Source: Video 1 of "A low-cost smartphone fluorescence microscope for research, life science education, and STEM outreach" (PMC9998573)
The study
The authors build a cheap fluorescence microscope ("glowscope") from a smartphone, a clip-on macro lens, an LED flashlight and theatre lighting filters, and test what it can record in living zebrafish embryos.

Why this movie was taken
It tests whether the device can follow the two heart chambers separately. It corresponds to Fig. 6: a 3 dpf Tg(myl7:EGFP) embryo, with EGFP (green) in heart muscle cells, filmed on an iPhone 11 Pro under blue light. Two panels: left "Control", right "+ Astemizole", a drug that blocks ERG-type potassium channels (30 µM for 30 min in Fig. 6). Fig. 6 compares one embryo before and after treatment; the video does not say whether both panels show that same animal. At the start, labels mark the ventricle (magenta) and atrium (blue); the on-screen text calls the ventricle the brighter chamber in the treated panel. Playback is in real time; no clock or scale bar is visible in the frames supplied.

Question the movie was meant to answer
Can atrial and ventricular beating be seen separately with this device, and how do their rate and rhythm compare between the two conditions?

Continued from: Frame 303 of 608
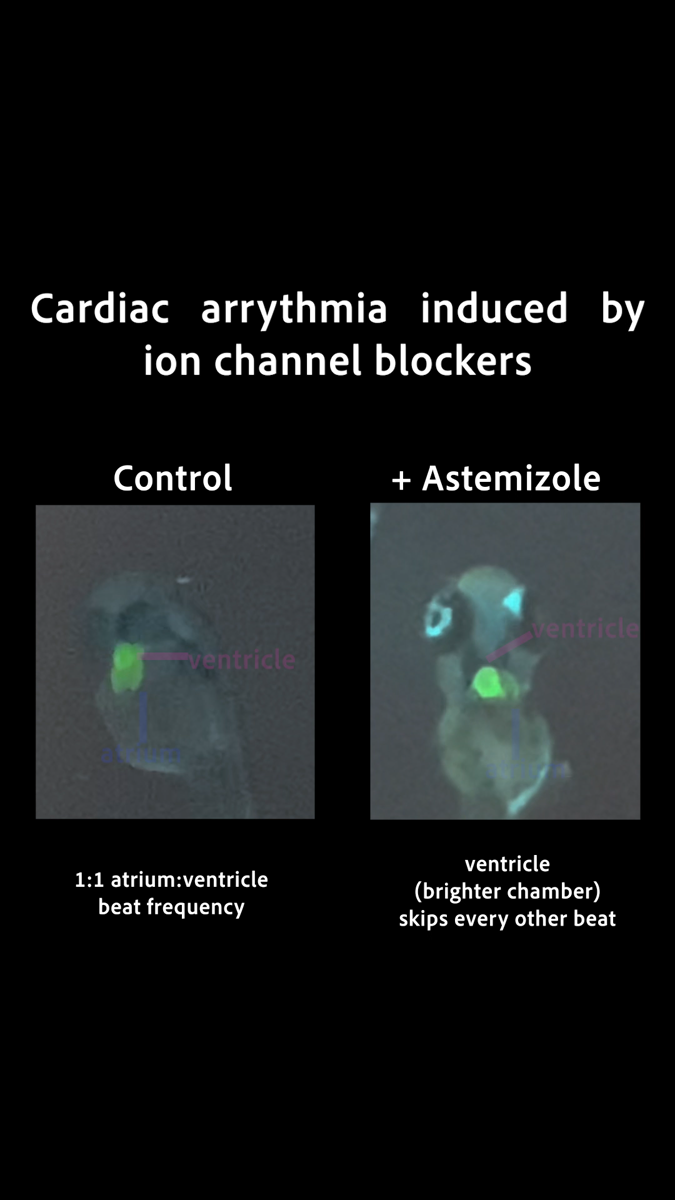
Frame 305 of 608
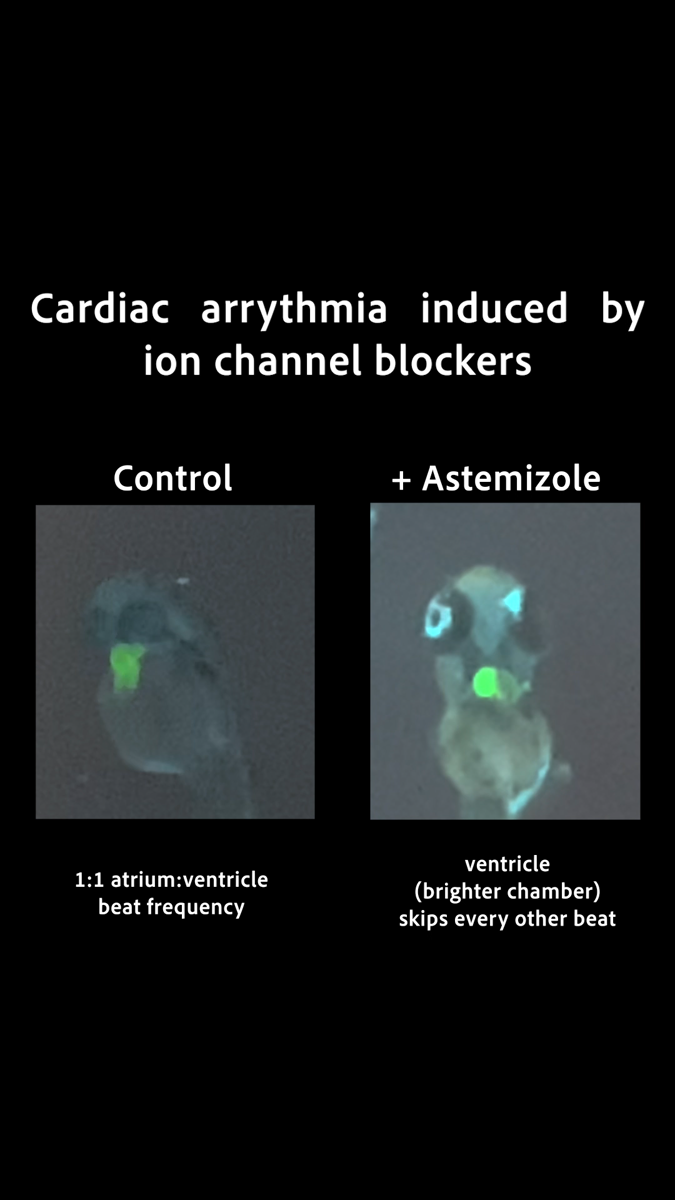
The treated heart does not visibly complete the stroke that was under way, because both embryos and their surroundings change abruptly as the labels vanish: an edit to another part of the recording. The atrium's jump from a small patch to a broad, dim chamber is therefore not rapid refilling, nor is the ventricle's rounder form a response to that atrial beat.

In the new stretch, the treated ventricle is a compact dome with its flatter face against a wide atrium, the waiting state seen before answered strokes. The control ventricle has a projection toward the head, perhaps its outflow end, above a narrow atrium, which fits atrial contraction.

Before the break, the treated atrium completed twelve strokes and the ventricle contracted six times, always after alternate strokes, while each of nine control atrial strokes was followed by one ventricular contraction. That already supports 2:1 block in one heart and 1:1 coupling in the other. Intervals cannot be counted across the edit.

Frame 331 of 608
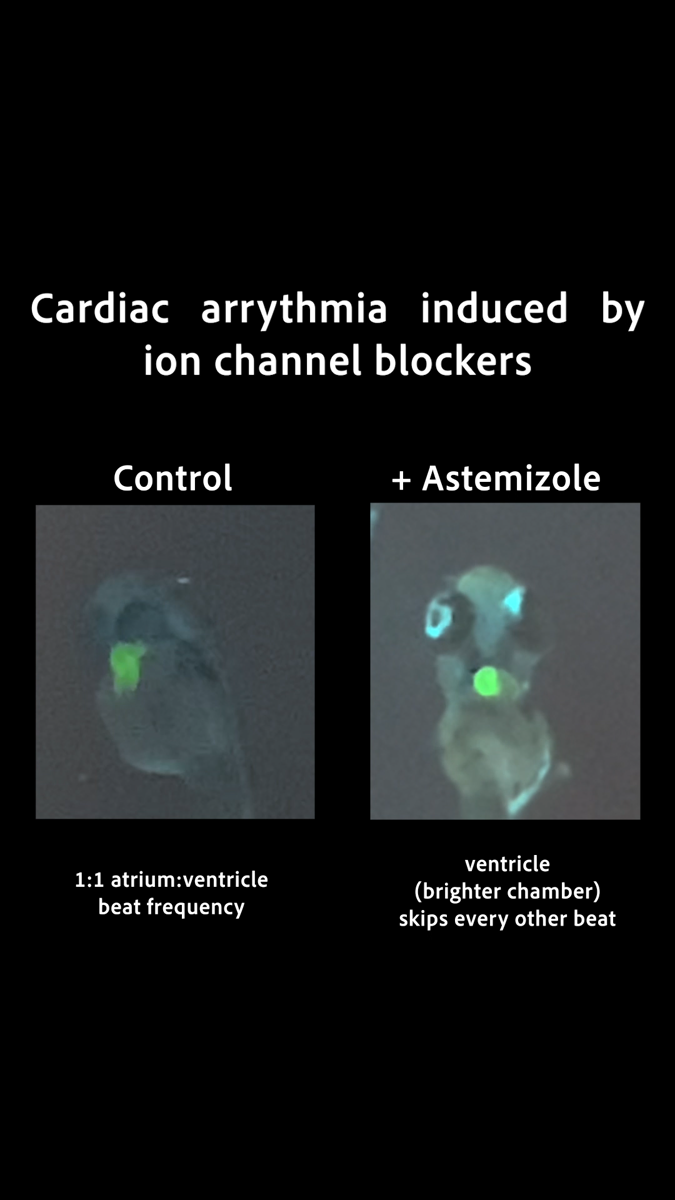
The treated atrium contracts twice in this new stretch, and the ventricle contracts only after the first. In that stroke, the atrium draws in to a small patch joined by bright muscle to a large, round ventricle, as expected if blood is moving into a relaxed chamber. The ventricle then shrinks by about 40% over some 14 frames while the atrium broadens. The second stroke finds it small and slanted and partly refills it, leaving a fuller dome as the atrium reopens.

The slanted form is the end of ejection, so the second impulse again arrives at a ventricle that has barely finished contracting. Prolonged repolarisation under ERG block could keep it refractory at that moment, the mechanism of 2:1 block shown for zebrafish with defective ERG channels (PMC7844309). No contraction has followed by the end of the interval.

In the control, the atrium narrows, the ventricle becomes compact as the atrium refills, and the atrium narrows again, giving one ventricular contraction between two atrial strokes.

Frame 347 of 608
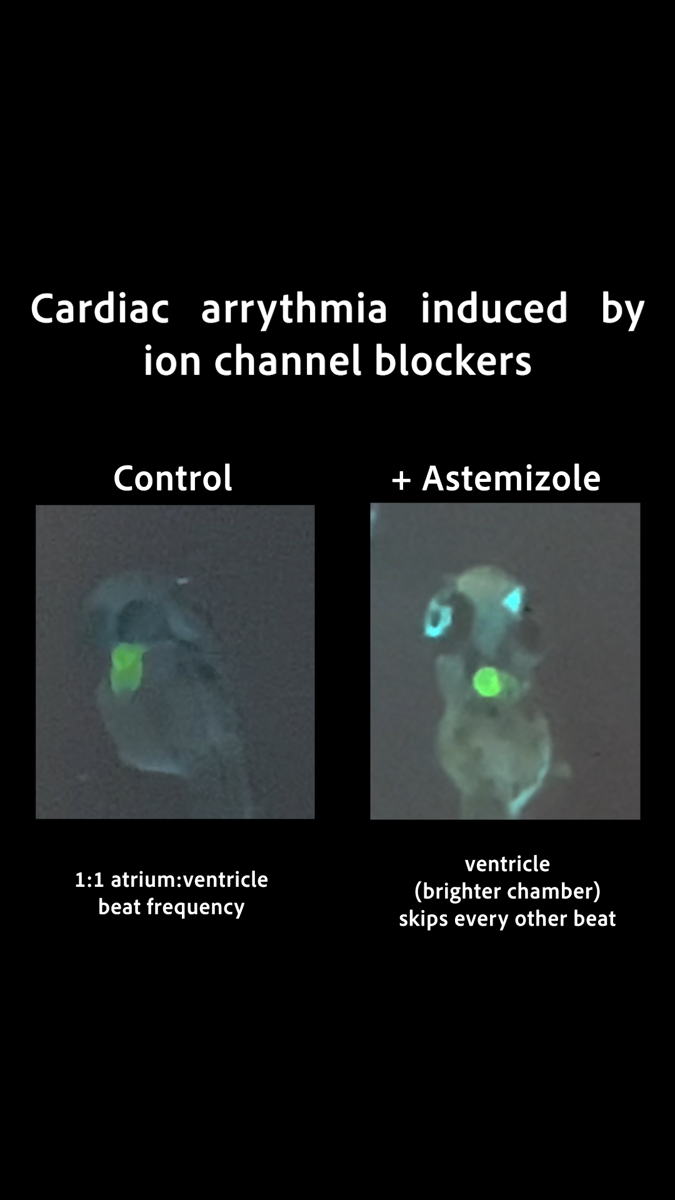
The treated ventricle sits out the missed beat, and then the next atrial stroke loads it. It stays flat-sided against a wide atrium, with no further shrinkage, until a bright strip of muscle appears at its lower edge by the atrium. The atrium then draws into a denser patch while the ventricle rounds up and briefly dims, probably because filling stretches its wall and spreads the EGFP. By the end the ventricle is a bright ball, just past its fullest, and the atrium may be starting to reopen.

The strip appears at the start of both answered and unanswered strokes, so it goes with atrial contraction; atrial or canal muscle bunching is the likely explanation. This stroke comes after a full atrial cycle without ventricular contraction, which gives ERG-blocked muscle time to recover. The ventricle should answer it, though ejection has hardly begun.

The control goes from a broad ventricle over a narrow atrium to a compact ventricle over a wide one, consistent with ejection and atrial refilling.

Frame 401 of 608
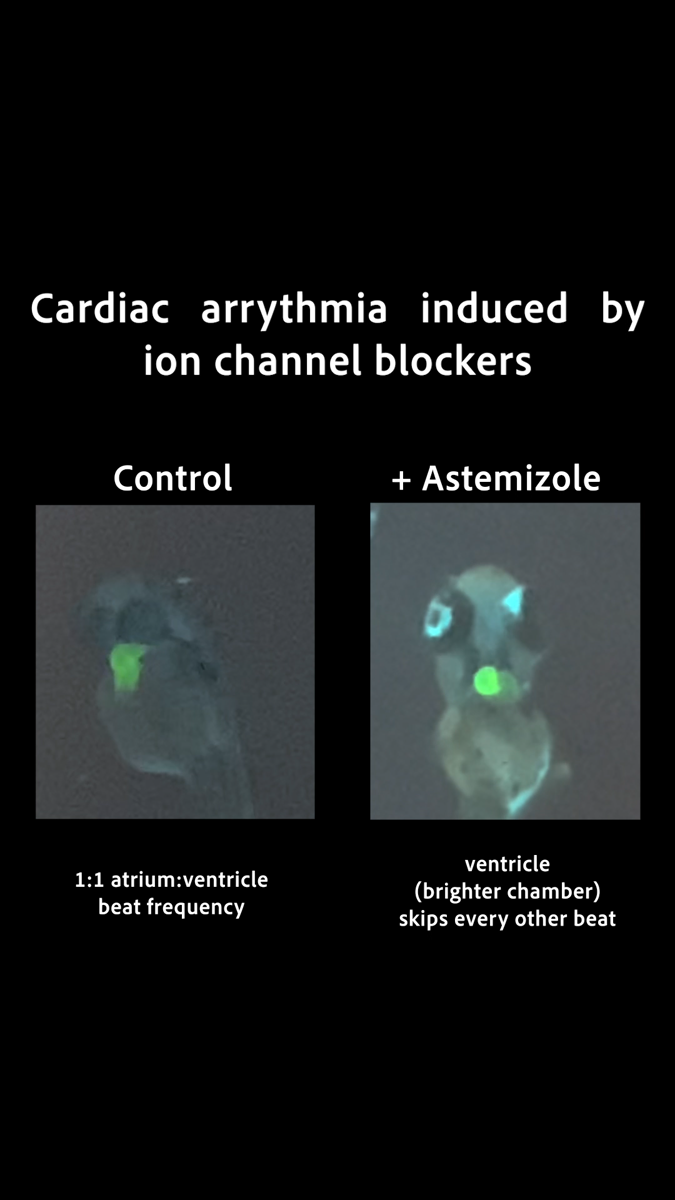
The treated ventricle contracts twice here while the atrium makes strokes at twice that rate. The loaded ventricle first shrinks to its smallest form, is partly refilled by an atrial stroke and then waits flat-sided. The next stroke fills it to a round ball and it contracts again; a further stroke then meets it small and refills it partway. Answered and unanswered strokes alternate without exception.

During ejection the ventricle shortens at its atrial face and at the edge toward the yolk, while its far wall hardly moves. It becomes much smaller than in the waiting state, so contraction explains the narrow form better than indentation by a filling atrium. The rhythm is what ERG-prolonged refractoriness predicts. However, this stretch is not a separate recording: from just before it, the treated film repeats beats already shown at the start, so it adds no independent beats.

In the control, the atrium narrows three times, the last just as the interval ends, and the ventricle becomes compact after each of the first two, fitting 1:1 coupling.

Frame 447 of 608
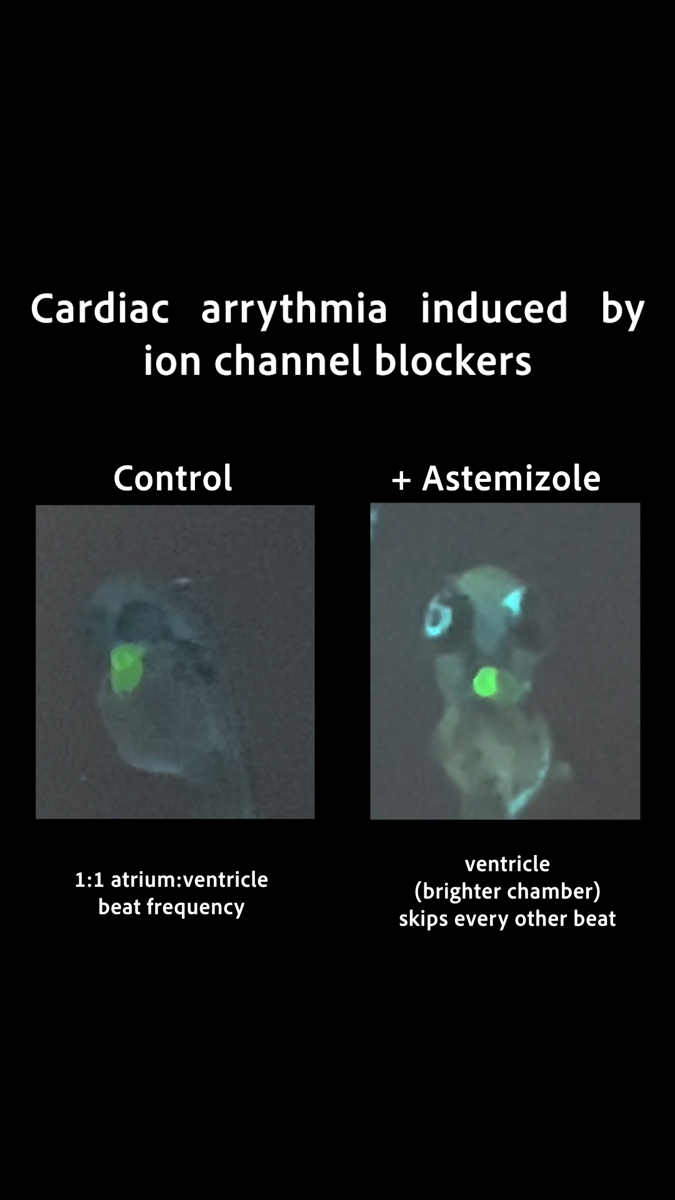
The treated ventricle waits through a missed beat, answers the next atrial stroke and misses the one after. After refilling beside a flat-sided ventricle, the atrium draws in to a small patch joined by a bright strip of muscle, while the ventricle becomes large, round and slightly dimmer, as expected if it is relaxed and being filled. It then contracts by nearly 40% as the atrium broadens. The next atrial stroke finds it small and slanted and only partly refills it, and the ventricle holds that intermediate size, flat-sided, to the end.

The second stroke brings filling without a later contraction, so the difference between strokes is not just the phase at which each is seen. A ventricle refractory through delayed repolarisation would accept some blood from that stroke without ejecting it.

In the control, two atrial narrowings are each followed by a compact ventricle over a fuller atrium, consistent with ejection and 1:1 coupling. Part-way through, its film too begins to repeat beats already shown, so these later beats are not independent.

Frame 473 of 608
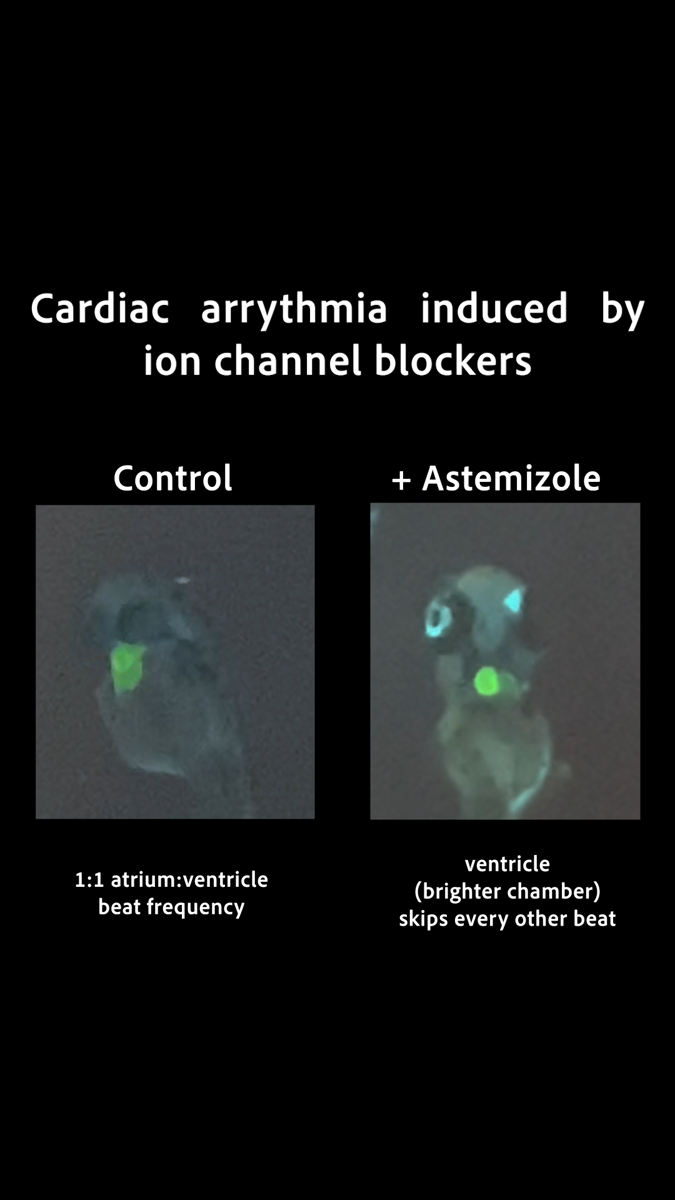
The treated atrium contracts twice, and the ventricle answers only the first stroke. In that stroke, the atrium draws in to a dense patch joined by a bright strip of muscle to a large, round ventricle, as expected if blood is entering a relaxed chamber. The ventricle then contracts for about 14 frames, its profile falling by some 45%, beside a wide atrium. The second stroke meets it at its smallest, slanted form and refills it only to a compact ball.

The ventricle reaches a clearly smaller peak in the second stroke than in the first, since it starts from an emptied state and not from one already part-filled. Under ERG block the second impulse would arrive while ventricular muscle is still refractory, giving 2:1 block. EGFP shows the missing contraction, not the failed excitation.

In the control, the atrium narrows near the start, the ventricle then becomes compact above a broad atrium, and the atrium is about to narrow again, fitting one ventricular contraction per atrial stroke.

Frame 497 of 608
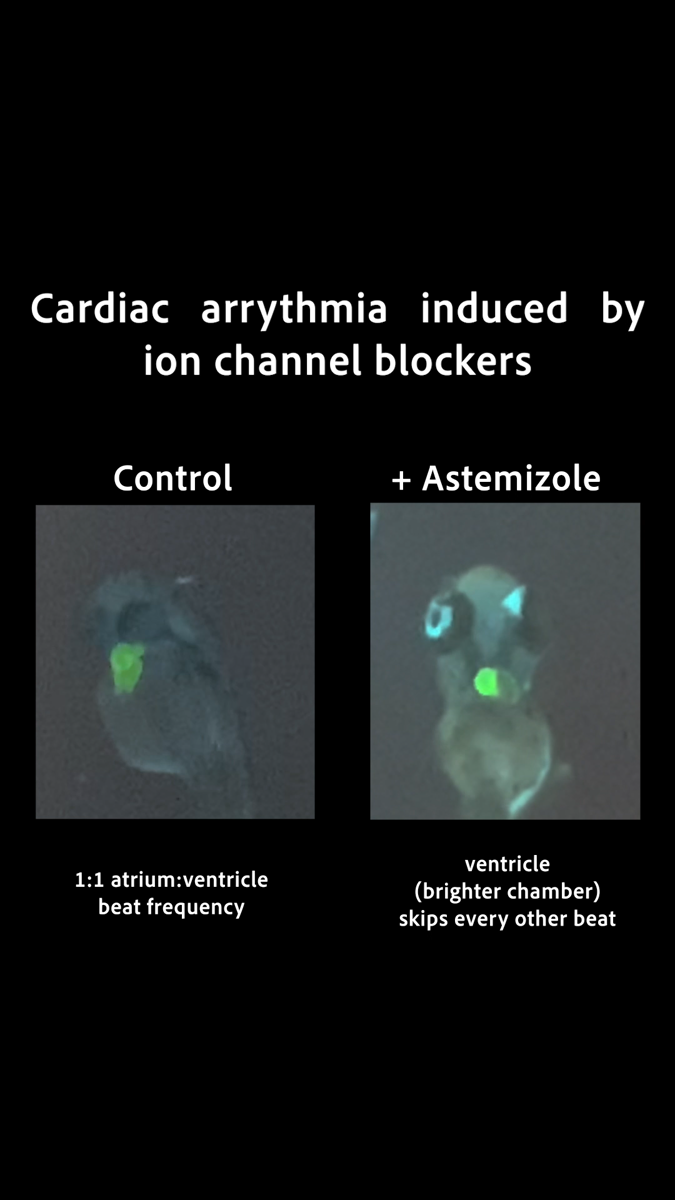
The treated ventricle sits out one atrial cycle, then answers the next stroke. The atrium first broadens beside a ventricle that settles at an intermediate, flat-sided size, and both hold there with no ventricular contraction. The atrium then draws in, and the ventricle bulges toward it to its large, loaded form, as expected if blood is entering a relaxed chamber. As the atrium widens again, the ventricle starts to contract, already smaller at the end than during its wait.

The held form and the final form both have a flat side, but they are different states: the first is a ventricle that skipped its beat, the second one that is ejecting. Their order is that of alternate-beat capture, expected if ERG block extends the ventricle's refractory state past one atrial interval and not past two.

In the control, one atrial narrowing early in the interval is followed by a compact ventricle over a refilled atrium, and the atrium narrows again as the interval ends, consistent with 1:1 coupling.

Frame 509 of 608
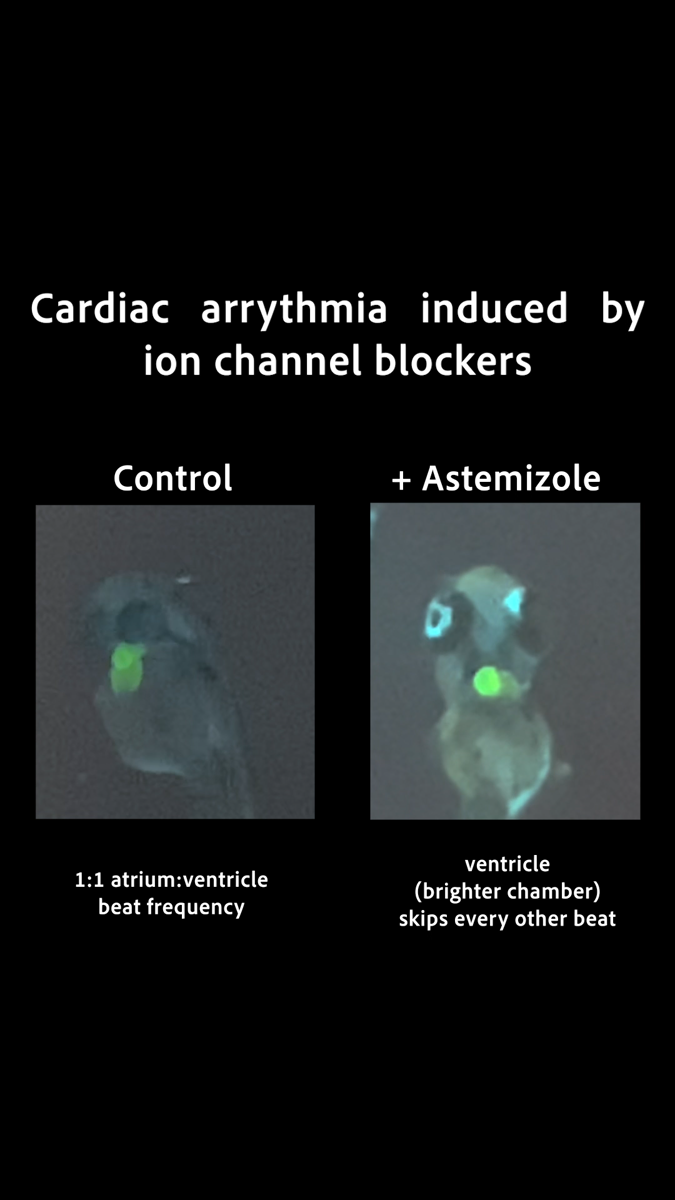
The treated ventricle finishes its contraction and is then partly refilled by an atrial stroke that arrives as it reaches its smallest size. The atrium stays wide beside a flat-sided, shrinking ventricle, and then its muscle grows denser next to the ventricle. A bright strip forms at the ventricle's lower edge while the ventricle is still small and slanted. The atrium draws in to a dense patch as the ventricle swells to a rounder, intermediate size, as expected if blood is entering a relaxing chamber.

The passage from small to rounder within this stroke supports alternation. It is the sequence of each unanswered stroke: the impulse meets an emptied ventricle, which fills but does not reach the larger size seen at the strokes it answers. A ventricle held refractory by ERG block at this moment would do this; whether it contracts afterward lies beyond this interval.

In the control, the atrium narrows at the start and the ventricle then becomes compact and round above a broader, oval atrium, consistent with ejection and atrial refilling.

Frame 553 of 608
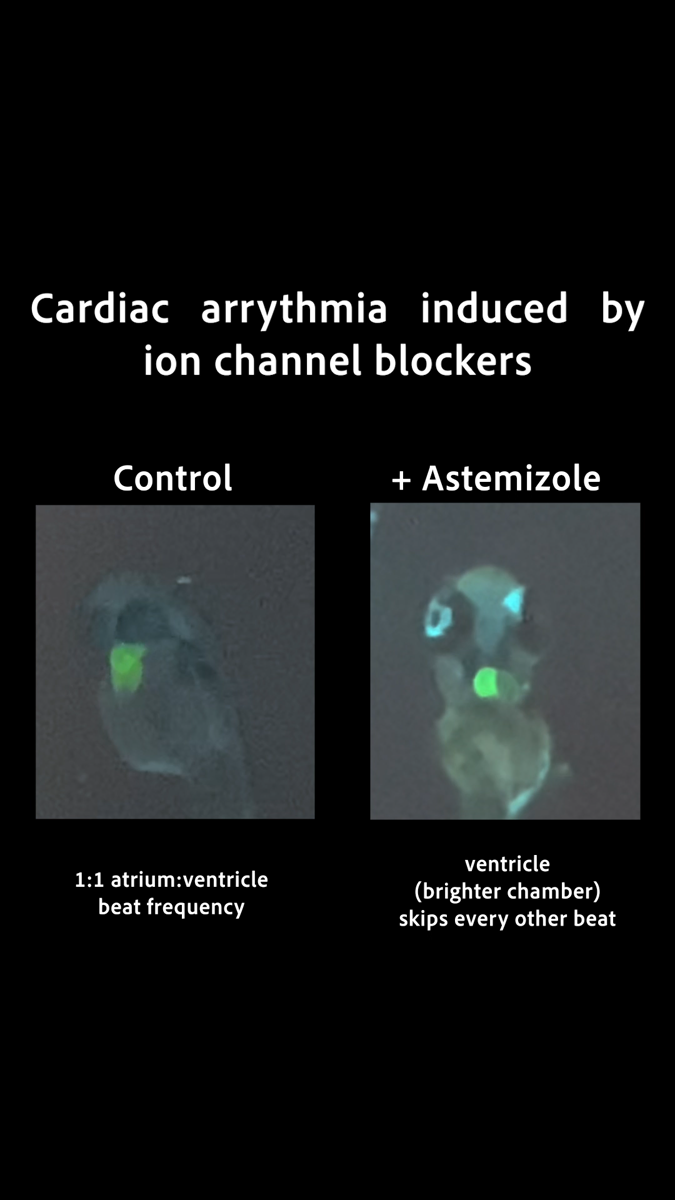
The treated atrium contracts twice more, and the ventricle again ejects after only one of the strokes. It first waits flat-sided, hardly smaller than after its last filling. The atrium then draws in, with the bright strip at the ventricle's lower edge, and the ventricle swells to its large, loaded form. It contracts over about 16 frames, losing some 40% of its profile while the atrium reopens. The second atrial stroke meets it at its smallest and refills it to an intermediate size, which it keeps to the end of the interval.

The two strokes therefore leave the ventricle very differently: strongly reduced after the first, almost unchanged after the second. Atrial contraction continues at an even pace across both, which places the failure downstream of the pacemaker, in the canal or ventricle. Prolonged ventricular refractoriness under ERG block is the likeliest cause.

In the control, the atrium narrows twice and the ventricle becomes compact between the two, consistent with one ventricular contraction per atrial stroke.

